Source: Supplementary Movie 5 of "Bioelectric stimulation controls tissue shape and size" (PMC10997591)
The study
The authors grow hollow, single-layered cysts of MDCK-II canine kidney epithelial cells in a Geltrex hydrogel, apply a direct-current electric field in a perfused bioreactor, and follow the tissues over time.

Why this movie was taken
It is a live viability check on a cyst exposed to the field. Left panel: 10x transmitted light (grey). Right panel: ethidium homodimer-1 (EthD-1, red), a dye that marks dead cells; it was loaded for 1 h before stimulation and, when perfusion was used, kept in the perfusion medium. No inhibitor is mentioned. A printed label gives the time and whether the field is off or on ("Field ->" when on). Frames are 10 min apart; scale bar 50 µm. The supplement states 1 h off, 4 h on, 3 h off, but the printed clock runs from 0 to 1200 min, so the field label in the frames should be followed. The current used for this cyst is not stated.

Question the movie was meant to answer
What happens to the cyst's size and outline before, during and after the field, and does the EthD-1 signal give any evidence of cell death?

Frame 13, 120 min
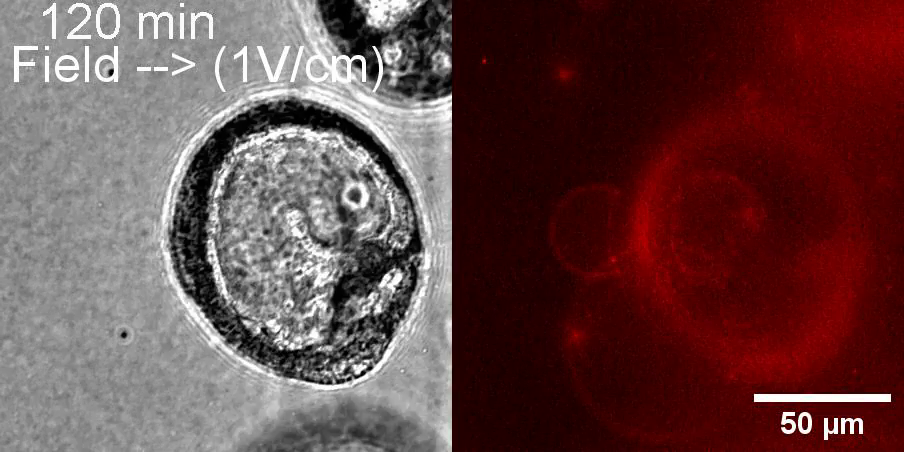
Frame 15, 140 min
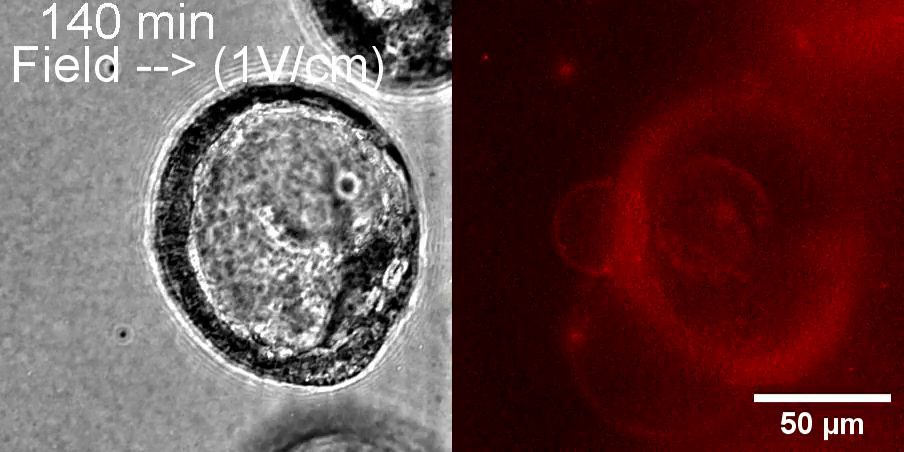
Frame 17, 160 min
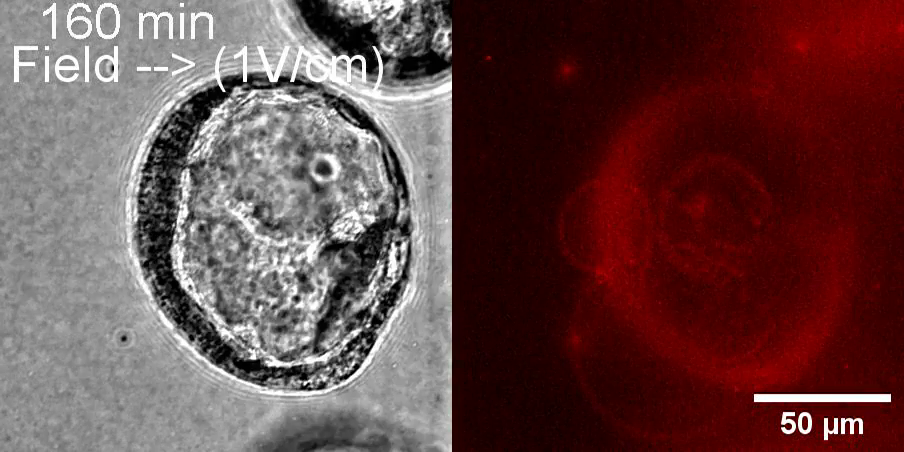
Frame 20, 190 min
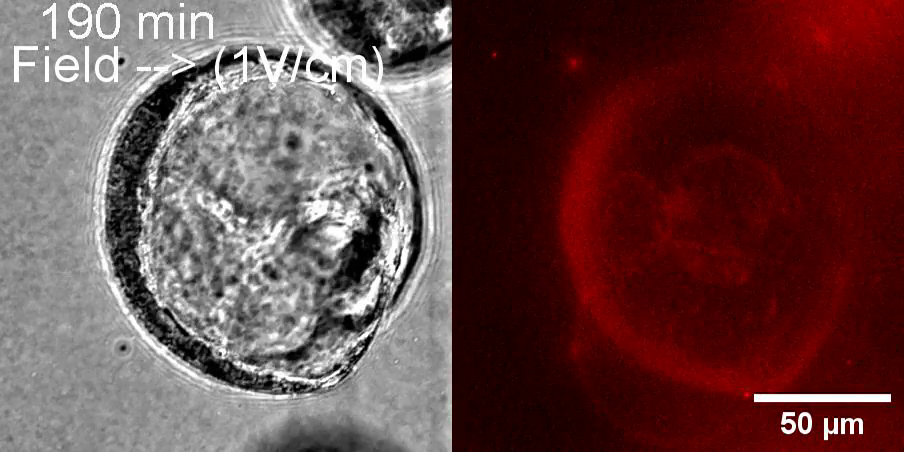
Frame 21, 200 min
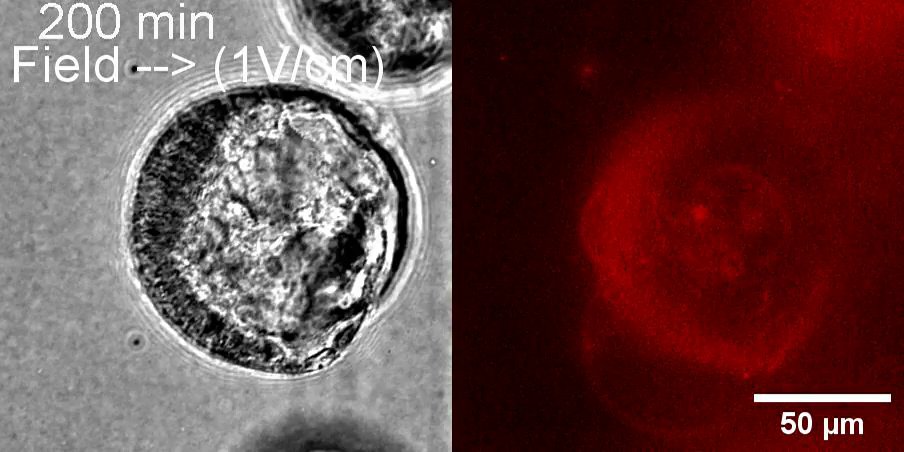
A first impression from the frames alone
The upstream wall stays tall while the rest thins, opposite to the side thickened in the study's confocal movies. As the lumen enlarges, the upstream layer stays about 13-18 µm thick and even thickens from about 13 to 16 µm by 160 min, while the rim toward the downstream side becomes thin. Uniform passive stretch cannot do this. In the study's confocal movies the downstream side thickens. Either the polarity drawn here differs, or local resistance from the neighbour and internal clump overrides the field cue, or the side depends on the cyst.

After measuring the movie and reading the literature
Cyst thickens on the wrong side of arrow
In both dead-cell-stain movies (2 of 2 cysts) the cyst wall stays thick on the tail side of the printed field arrow, opposite to the study's other untreated cysts that we opened (3 of 3); a reversed arrow or image is the likeliest but untested reason.

Electrode polarity, image orientation and drug history of this recording could not be tested, so the cause below is inferred. The asymmetry itself is seen. In Movie 5 the wall at the tail of the printed arrow stays mostly 10-14 µm tall while the cyst inflates, and the upper-right rim thins from about 13 µm to 3-5 µm on line profiles. Uniform stretch at constant volume would leave about 7.5 µm everywhere (inference). Two parts of the first reader's account fail or weaken: the tail wall does not thicken from 13 to 16 µm before rupture (one sector thins to 9 µm), and the automatic measure gives no clean right-side baseline. The wall thickens to 20-24 µm only on collapse. The left edge travels about 30 µm leftward and turns back at field-off.

The same side is thick in 2 of 2 EthD-1 cysts. Movie 4's isolated cyst shows it more strongly, about 35 µm left and 3 µm right at frame 16, so a neighbour or clump is not required; a local contribution in Movie 5 is not excluded. In 3 of 3 other untreated MDCK movies opened the arrowhead side is thick, and Movie 7 switches side with the arrow. Figure 4 agrees. Tail-side thickening also appears with the PI3K inhibitor LY294002, but no inhibitor is mentioned for Movies 4 and 5.

The simplest account is ordinary cathode-directed crowding in recordings whose arrow or image orientation is reversed (about 75%). Of the six movies viewed, only these two carry '1V/cm' and a 1200-min clock, at odds with the paper's 5-10 V/cm and 8-h protocol. The gel steps right at field-on and left at field-off in both (+1.9/-2.5 and about +6/-2.8 µm), with the opposite sign in Movie 3 (-0.9/+1.0). This hint is weak: Movie 3 makes a +1.0 µm step without any field change, Movie 4's jump was poorly matched, Movie 7 shows no step at reversal, and the LY294002 comparison that would separate a reversed field from a reversed cell response could not be run.

A true anodal response (about 10%) and an undeclared inhibitor (about 8%) remain open. The later SCHEPHERD paper again reports cathodal thickening in kidney cysts. What is left as new is a discrepancy in two movies that the passages read do not mention. Its practical value is a caution: do not read field direction from Movies 4 and 5 until the electrode log and raw image orientation are checked.

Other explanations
1) True anodal response from batch, EthD-1 or field strength, about 10%: 2 of 2 EthD-1 cysts fit, probably from one session (inferred), and the text says hiPSC spheroids reverse; against it, cathodal response in 3 of 3 other untreated MDCK movies opened. No EthD-1 movie without field or with a reversed field exists to test it. 2) Undeclared or carried-over PI3K inhibitor, about 8%: Movie 12 and Fig 5d-f give the same side; no inhibitor is mentioned. Untested. 3) Neighbour or luminal clump, about 4%: 1 cyst without a close neighbour or clump (Movie 4) shows it more strongly, and the neighbour in Movie 5, only partly in view, looks thick left and thin lower right (by eye). In Movie 5 alone the thin rim does face the neighbour, so a local contribution there is not excluded. 4) Tilt or focus, about 3%: the red channel independently shows a left/lower crescent and the asymmetry relaxes after field-off; no z-stack. 5) Side chosen at random per cyst: disfavoured by the 3 of 3 versus 2 of 2 split by recording type and by Fig 4b-c, but not formally tested.

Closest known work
Nearest: PMC10997591 (opened; source): same crowding on one side and thinning on the other, at the cathode. Left as new: only that the EthD-1 movies (2 of 2) show it on the other side of the printed arrow, unremarked in the passages read. PMC13440421 SCHEPHERD (passages opened): again thinning at the anode side and thickening at the cathode side in kidney cysts; no untreated reversal in those passages. PMC10925272 (passages opened): MDCK monolayer electrotaxis at 3 V/cm, no cysts. PMC8307614 and PMC11186957: search listing only.

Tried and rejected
Automatic cyst segmentation merged with the neighbour and text and was dropped. EthD-1 background left versus right gave no usable polarity gradient. Gel drift: Movie 2 steps mixed in sign (-4.8 to +2.3 µm) and Movie 7 too noisy; Movie 12 unmatched, so the gel marker is informative in 3 of 6 movies and only weakly. Right wall at 0° and lower right in Movie 5 not measurable because of the clump. Automatic right-side baseline unreliable.

